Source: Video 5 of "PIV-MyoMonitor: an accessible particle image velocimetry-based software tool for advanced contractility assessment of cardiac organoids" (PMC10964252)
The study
The authors wrote software that measures contractile motion from ordinary videos of cardiac models made from human induced pluripotent stem cells (hiPSCs). Particle image velocimetry (PIV) compares small image windows between consecutive frames to calculate local displacement velocity.

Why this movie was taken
It is one of the software's video outputs for a cardiac organoid, probably from the C2N3 hiPSC line and about day 30 of differentiation. No drug treatment is mentioned for it. Single panel, transmitted-light greyscale, no fluorescent marker; the organoid is the large dark round body. Any arrows or small marks drawn on it are calculated velocity vectors (direction and size of local motion), not stained structures. The printed label is a frame number, not a time; the interval is not stated for this file. A scale line is near the bottom, but its label is not clearly legible.

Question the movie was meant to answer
Where, when and in which direction does the organoid move, if at all?

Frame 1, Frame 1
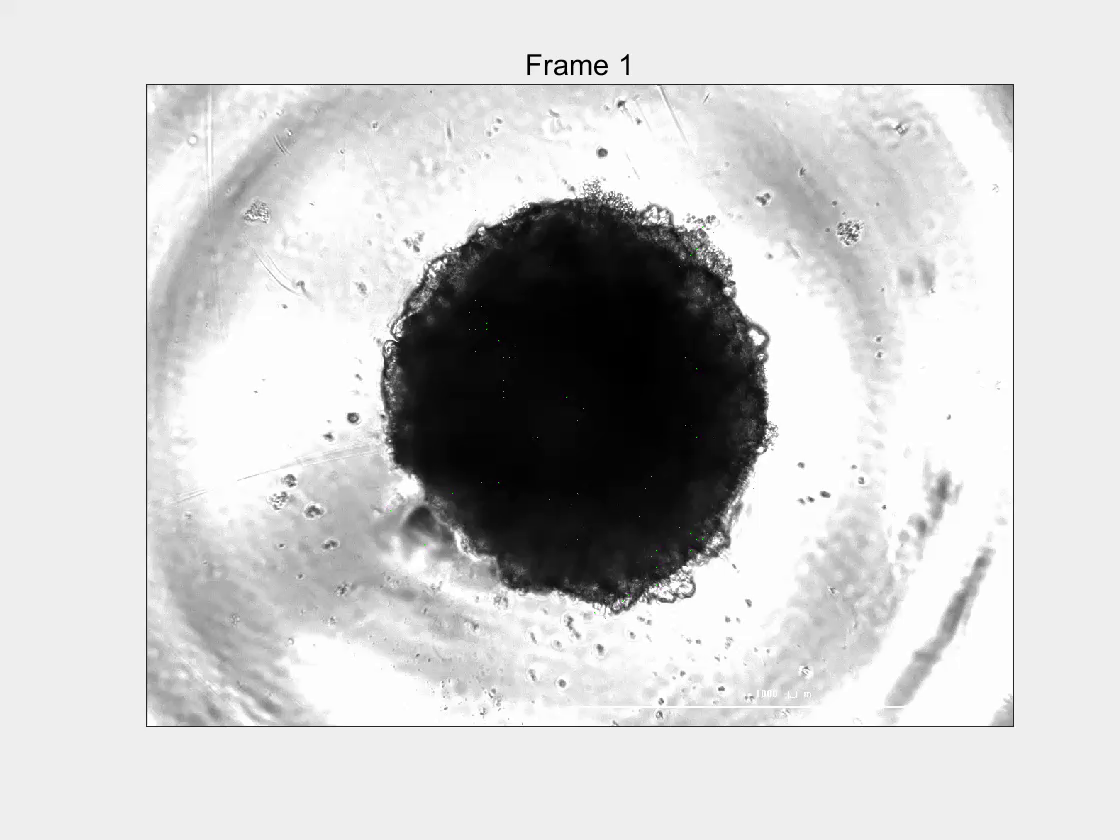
The organoid is a compact ball of tissue derived from human pluripotent stem cells, probably about a month into differentiation. By this stage such organoids typically contain cardiomyocytes along with stromal and other non-muscle cells, though nothing here labels cell types. In beating cardiac tissue, pacemaker-like cells depolarise spontaneously and the action potential spreads through gap junctions. Calcium enters through L-type channels and triggers further release from the sarcoplasmic reticulum, so that sarcomeres shorten; calcium is then pumped away and the tissue recoils elastically. The movie asks whether this organoid moves in that way, and where, when and in which direction.

At this moment the tissue is nearly still: the velocity marks are scattered points with no measurable length or shared direction, as expected between beats, although one frame cannot separate a resting phase from an organoid that does not beat. The body is so thick and dense that it blocks almost all light, leaving its core without texture, so motion there would be hard to track. The thinner rim passes light and shows rounded, vesicle-like protrusions and granular clusters, probably loosely attached or shed cells, while similar debris lies around it. This textured edge should report any contraction most reliably.

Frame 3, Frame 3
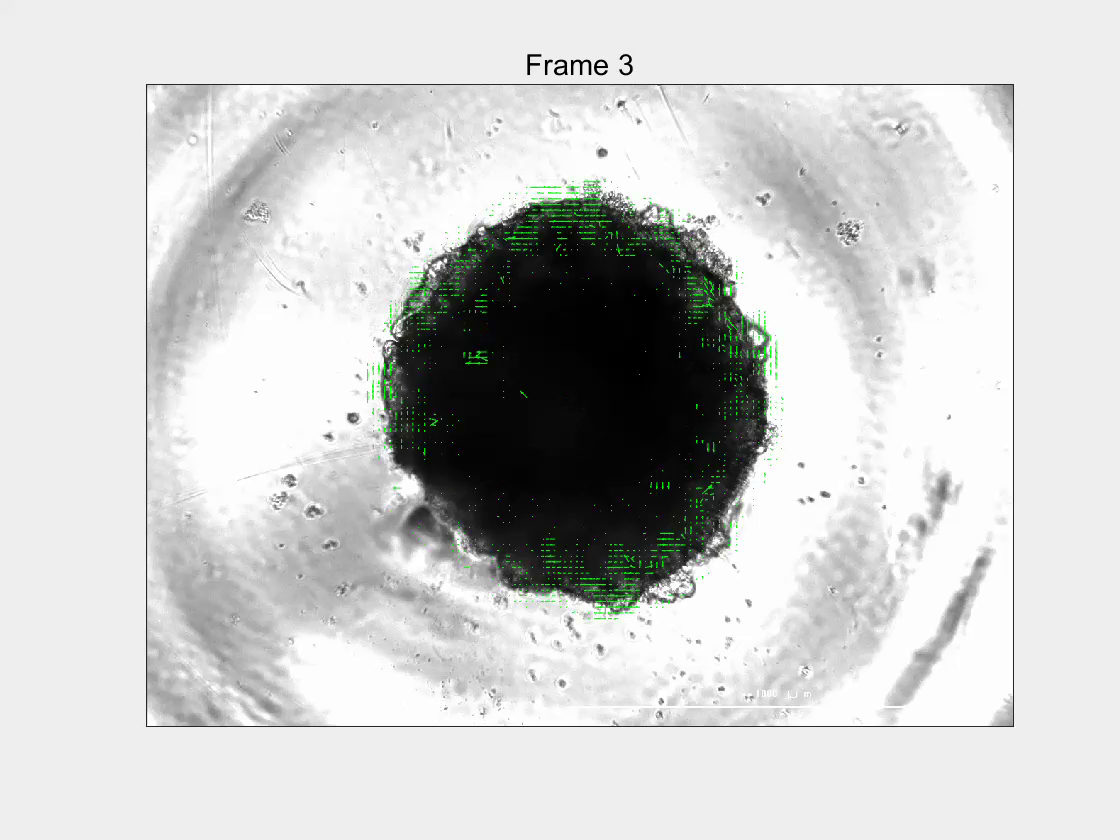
The organoid is just leaving rest: after almost no motion through frame 2, velocity vectors appear around most of its rim within one frame. The rim's protrusions still hold their frame 1 positions, so these vectors probably compare this frame with the next and mark a movement that is only starting. Such a sudden, widespread onset fits the start of a beat, with electrically coupled cardiomyocytes activated nearly together, but one burst shows neither rhythm nor calcium signalling.

The vectors run mainly sideways at the top and bottom and up or down at the two flanks, so they lie along the edge instead of pointing toward the centre. That could mean a small twist, as unevenly placed muscle pulling off-centre might produce. The arrowheads are too small to give its sense, though, and matching along a smooth dark edge is ambiguous, so the displaced protrusions must decide. The surrounding debris stays in place, which argues against stage movement. The sparse core vectors probably reflect poor tracking in opaque tissue, not a resting centre.

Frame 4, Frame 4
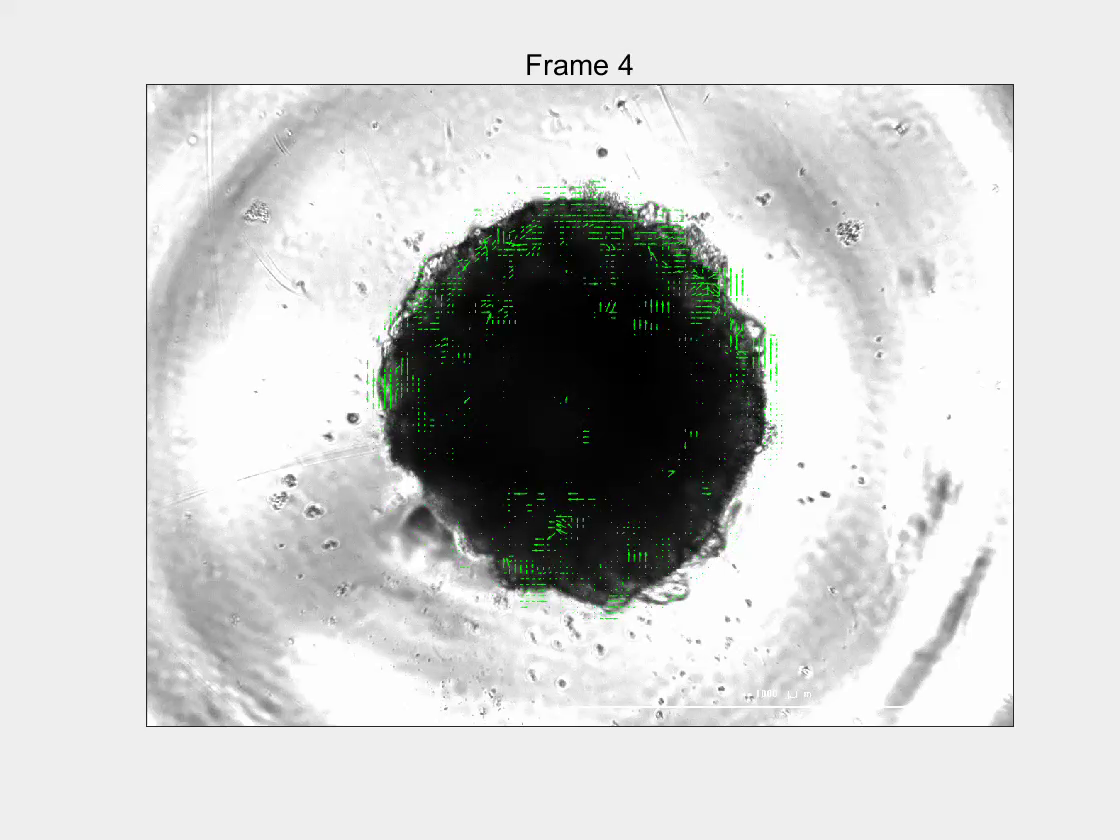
The organoid contracts, and nearly its whole rim is carried the same way: left, by roughly 1% of its diameter. The upper rim and the left edge both move left, so the left edge bulges outward; the protrusions at the lower right move left and slightly down. The vesicle on the right flank travels furthest, left and up by about 2% of the diameter. The outline's area barely changes. This is therefore mainly a displacement of the body with uneven deformation and only a slight anticlockwise turn, not an even squeeze, and the twist suggested by the vectors is at most a small part of it. With surrounding debris in place, the tissue probably moves itself, by muscle pulling off-centre or rocking the ball on its support.

The next vectors are strong along the upper rim, upper right shoulder and left flank but sparse at the lower right, so the coming step should be uneven. Whether it continues the contraction or begins recoil cannot be told yet. The mixed-direction patches in the opaque core are probably mostly tracking noise.

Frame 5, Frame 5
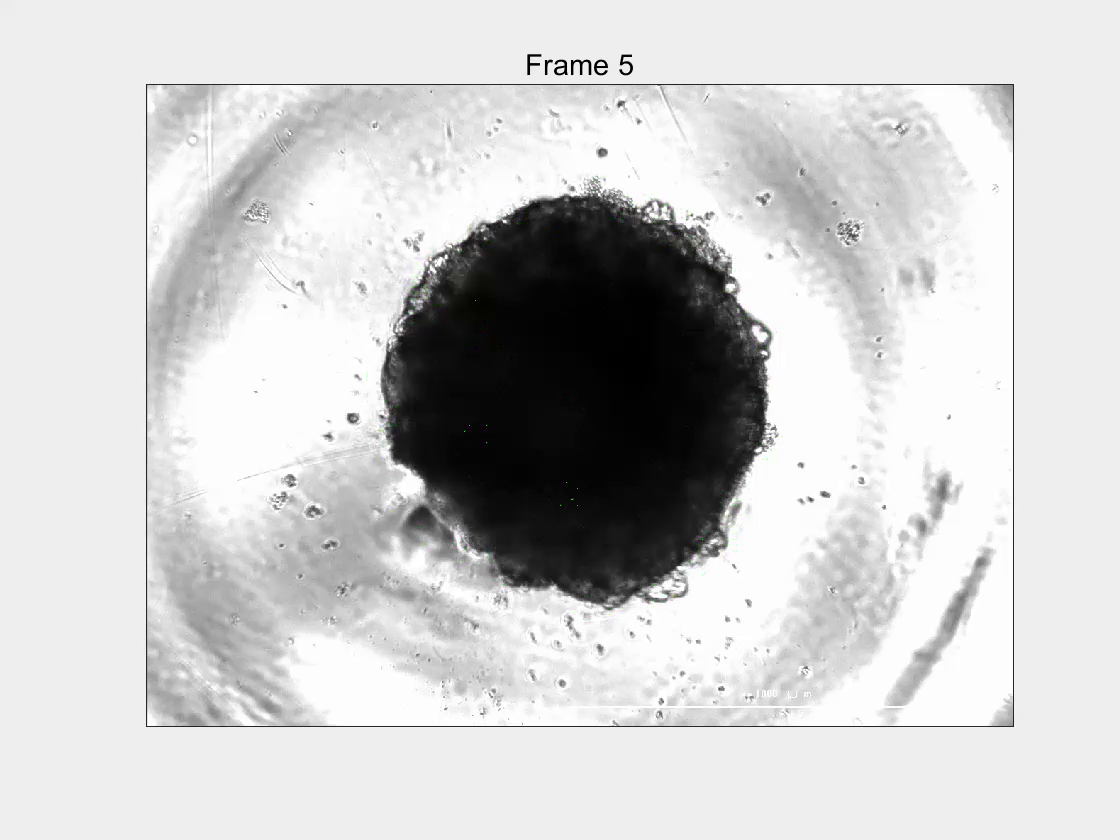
The organoid swings to a second displaced position and has not come to rest. The upper rim and both flanks now stand about 1% of the diameter above their resting positions. The upper rim and the right flank's vesicle have moved back to the right, the vesicle outward past its resting place, while the lower right protrusions stay about as far left as before. The body is thus raised and turned slightly clockwise. The debris stays in place, so the tissue itself made this movement.

The rim does not simply reverse its first path: it goes left, then up. Muscle regions could be shortening or relaxing in sequence, or the ball could be rocking as force begins to fall; calcium and crossbridges are unseen, so late contraction and early relaxation cannot be separated.

The vectors seem to compare each frame with the next, so those in frame 4 map this swing. Almost none remain now, which forecasts a pause into the next frame, but one in a displaced shape, not in diastole.

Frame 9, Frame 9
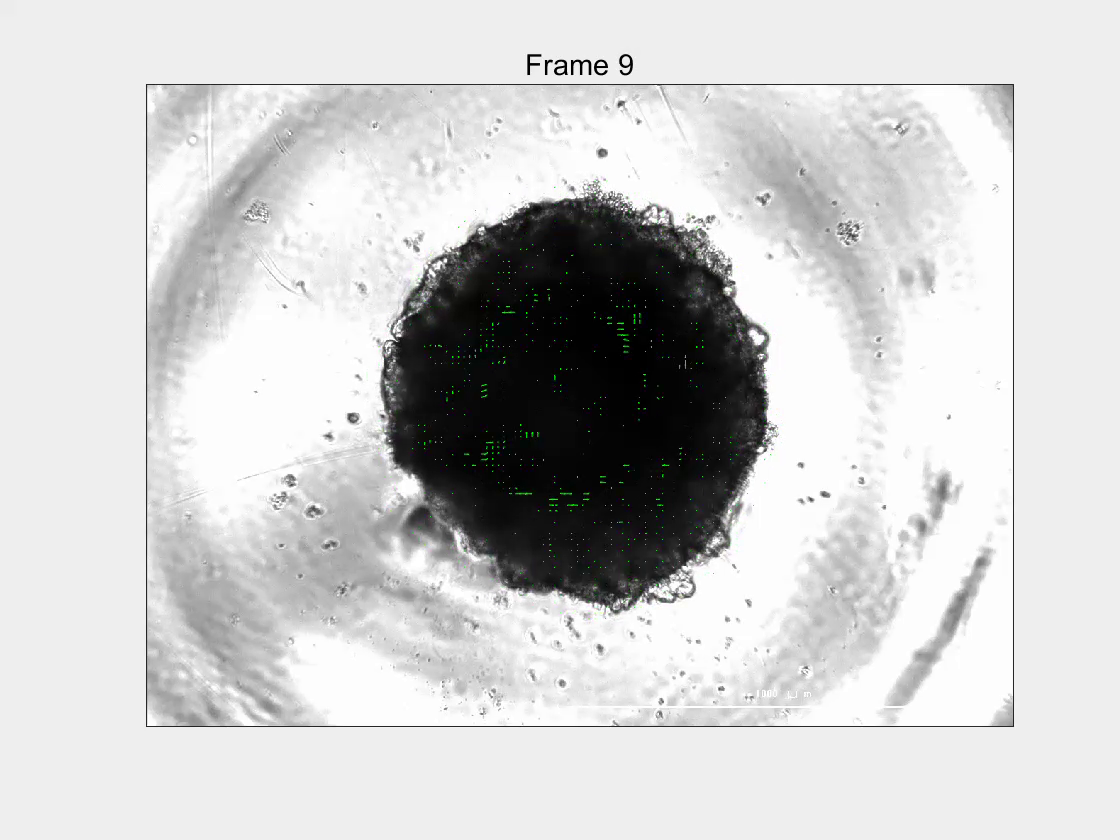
The organoid returns to its starting shape, completing its first beat. Frames 5 and 6 show the same tissue positions, probably a repeated video frame and not a true hold, and the vectors at frame 6 map the return. By frame 7 nearly the whole rim has dropped by about 1% of the diameter, upper rim and both flanks included, while the lower right protrusions move clearly right. The rim is then within about 0.3% of its frame 1 position, and the small remainder fades through frame 9. Debris stays in place.

A large quick return followed by a faint tail fits elastic recoil as muscle force falls, then slower creep of matrix and non-muscle cells. In cardiomyocytes generally, calcium is pumped back into the sarcoplasmic reticulum and out of the cell, and crossbridges detach; neither is seen here. An excursion that leaves and regains one shape favours muscle contraction over passive drift, but a single beat shows no rhythm.

The core vectors at frame 9 lack matching rim motion, so they are probably tracking noise.

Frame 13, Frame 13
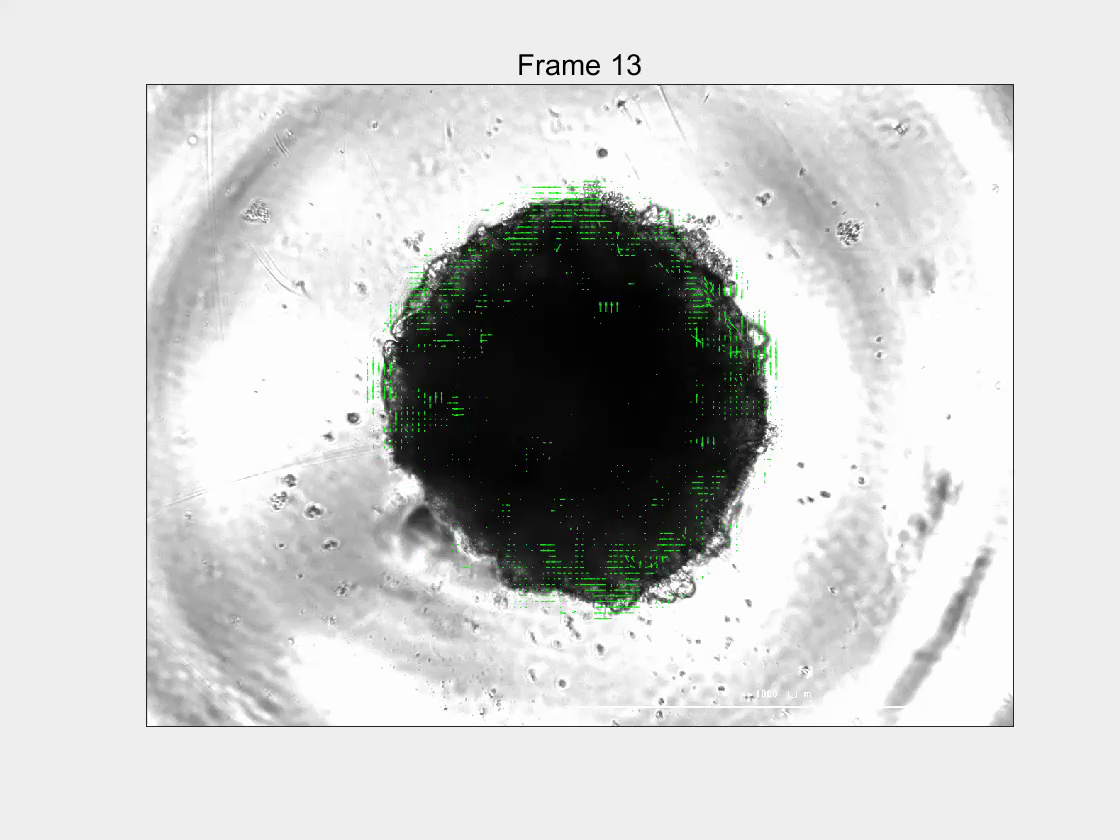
The organoid stays at rest through frame 12, then starts a second beat that closely resembles its first. At frame 13 the vectors again run sideways along the top and bottom and vertically at the two flanks, with some oblique motion at the upper right shoulder. The protrusions still hold their resting positions, so these vectors mark displacement that is only beginning. The same pattern returning suggests that the same muscle layout and mechanical constraints shape each contraction, while the still debris argues against stage motion.

The long rest before this onset was probably diastole: the tissue sat in nearly the shape it had in frame 1, with only a trace of residual creep.

Onsets at frames 3 and 13 are ten frames apart, suggesting spontaneous pacing, but one interval cannot show regularity or give a rate. During the pause, pacemaker-like cells were probably depolarising slowly toward threshold, with cytosolic calcium low; neither is measured here.

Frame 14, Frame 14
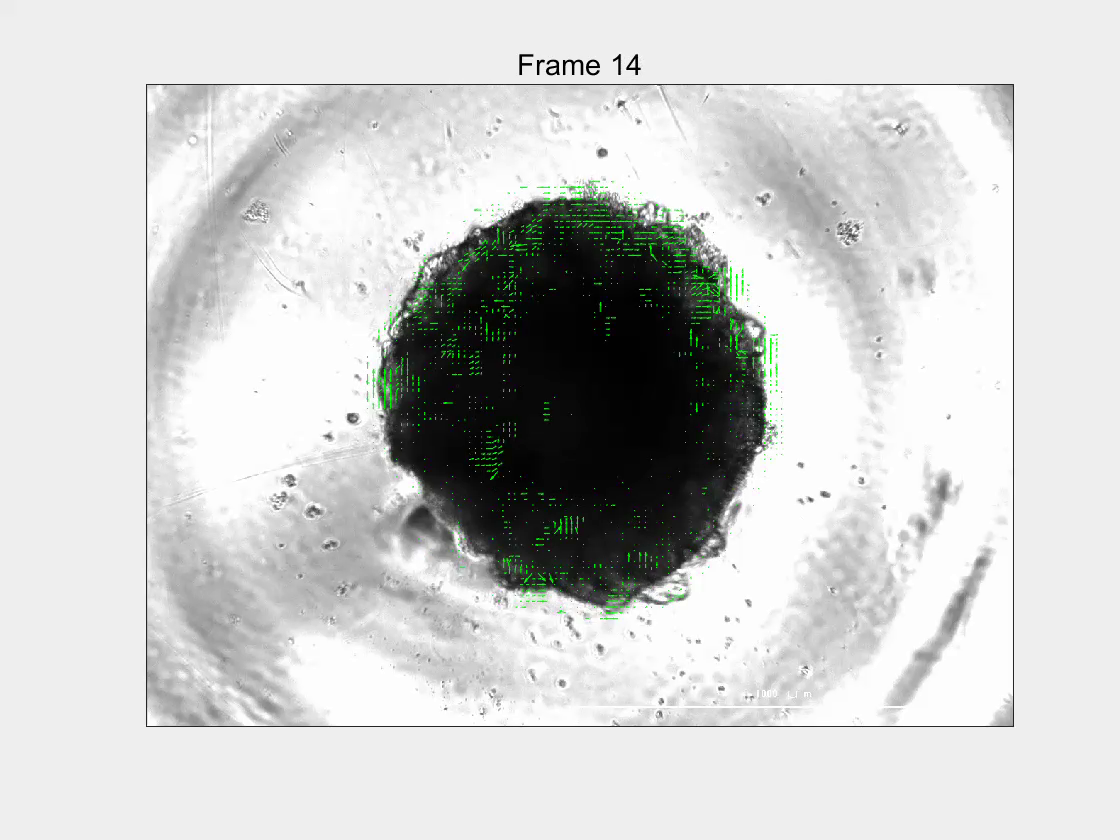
The organoid contracts again, closely repeating frame 4, so this now looks like a reproducible beat. Over one frame the upper rim's protrusions move left, the right flank is drawn left and up, and the lower right protrusion also shifts left. The left edge does not pull inward but shifts slightly outward, so the tissue is being displaced and deformed rather than evenly squeezed. The debris, and the dark mass by the lower left edge, stay in place, which argues against stage motion.

This displacement supports reading frame 13's vectors as the onset. The new vectors are again strong along the upper rim, right shoulder and left flank and sparse at the lower right, so they probably map the same swing to a raised position that followed frame 4, which the next frame can test.

A recurring, stereotyped shape suggests electrically coupled cardiomyocytes pulling through a fixed, uneven muscle layout. Calcium-triggered sarcomere shortening is the probable driver, though neither is visible here.

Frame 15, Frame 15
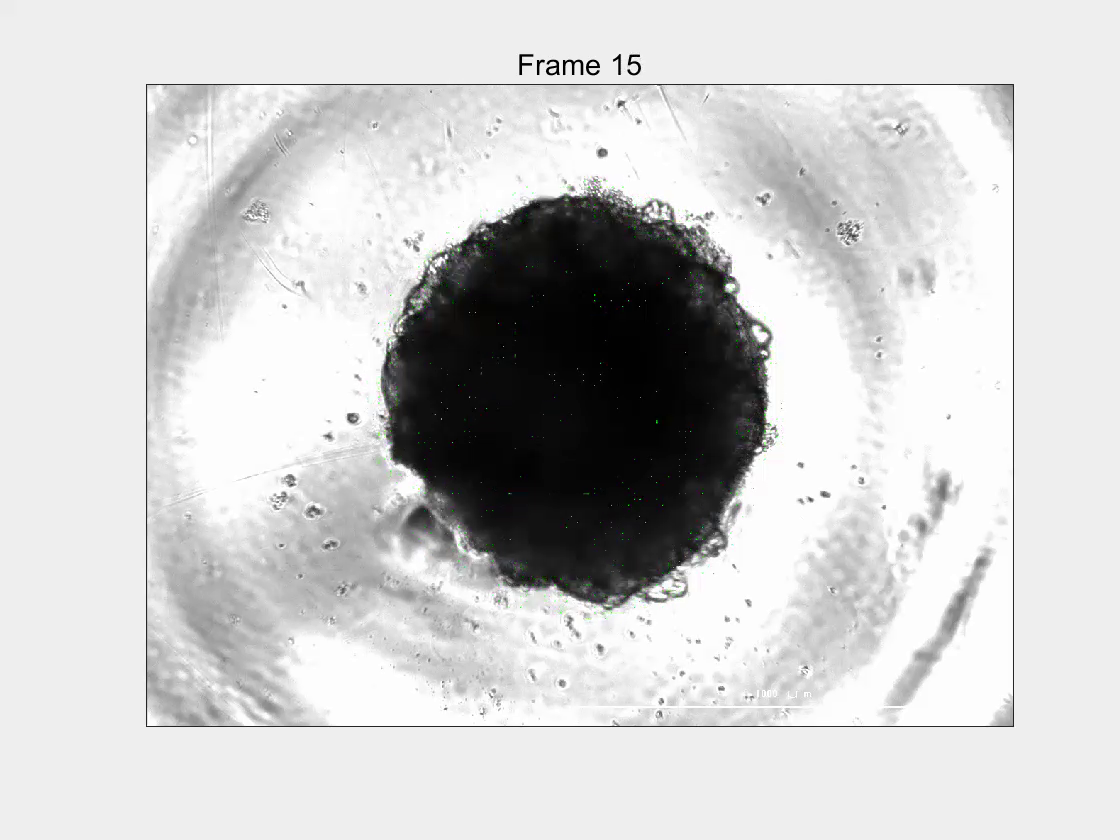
The organoid swings to the raised position for the second time, as it did after its first contraction. The upper rim and left flank rise, the upper rim's protrusions move right, and the right flank's vesicle moves outward and down, though it remains above its resting place. The lower right tissue stays well to the left of rest. Nearby debris is fixed. The body is therefore still about 1% of its diameter away from its diastolic shape, and only part of the leftward shift has been undone.

The same two positions in the same order, left and then raised, imply a reproducible mechanical sequence. Different muscle regions could peak one after another, or one contraction could tilt the ball and then let it roll as force falls. Calcium decline and crossbridge release may already have begun, but nothing here reports them.

Almost no vectors remain, so little movement is expected into frame 16. As after frame 5, this stillness should not be read as rest, and a repeated video frame could produce it.

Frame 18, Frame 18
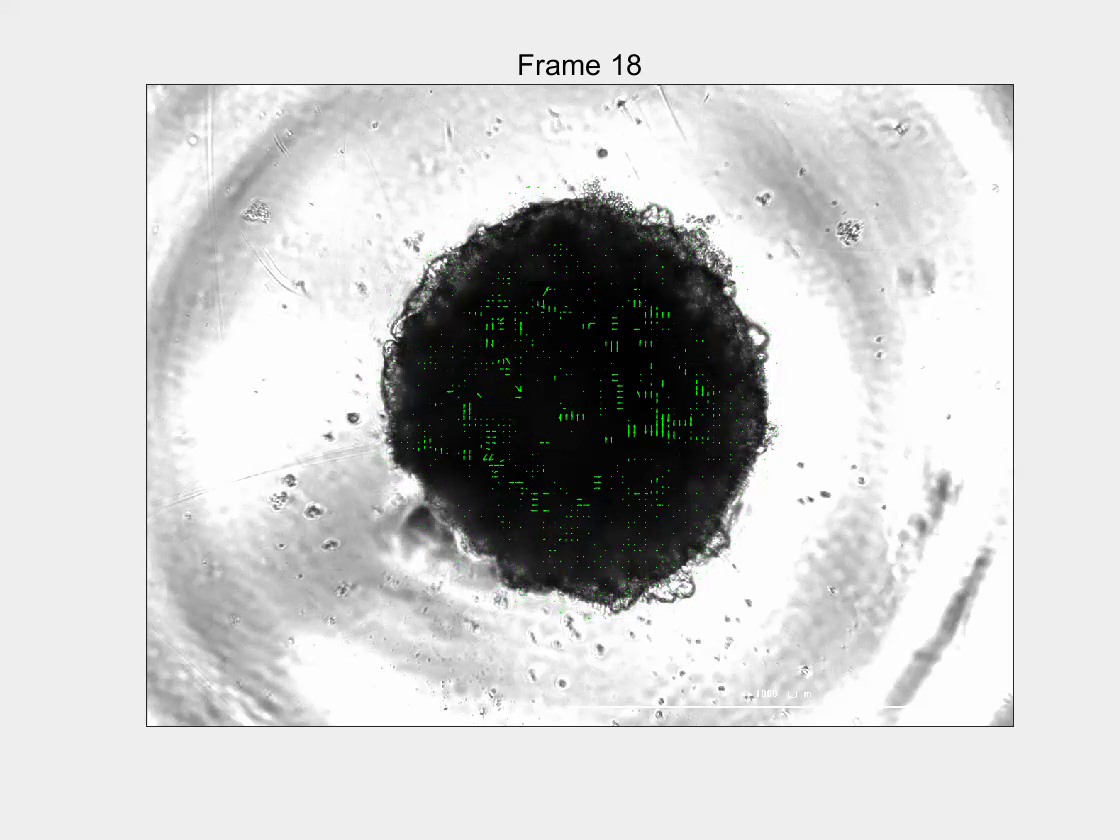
The organoid finishes its second beat as it did its first, returning from the raised position to its resting shape. Tissue positions are unchanged between frames 15 and 16, where vectors reappear. By frame 17 the upper rim and both flanks have dropped together by about 1% of the diameter and the lower right protrusions and bottom edge have moved right, while the debris stays put. Only a small offset remains, and it shrinks further by frame 18. Upper and lower tissue thus return in the same step, and the faint tail fits viscoelastic creep after muscle force has largely gone.

Onset, leftward displacement, raised position and return have now each recurred after ten frames, which favours regular pacing but covers only two beats. The still step falls at the same point both times, yet tissue positions match too exactly for a moving body, so a repeated video frame is its likeliest cause.

The mixed-direction core vectors at frame 18, without matching rim motion, are probably tracking noise rather than a new beat.

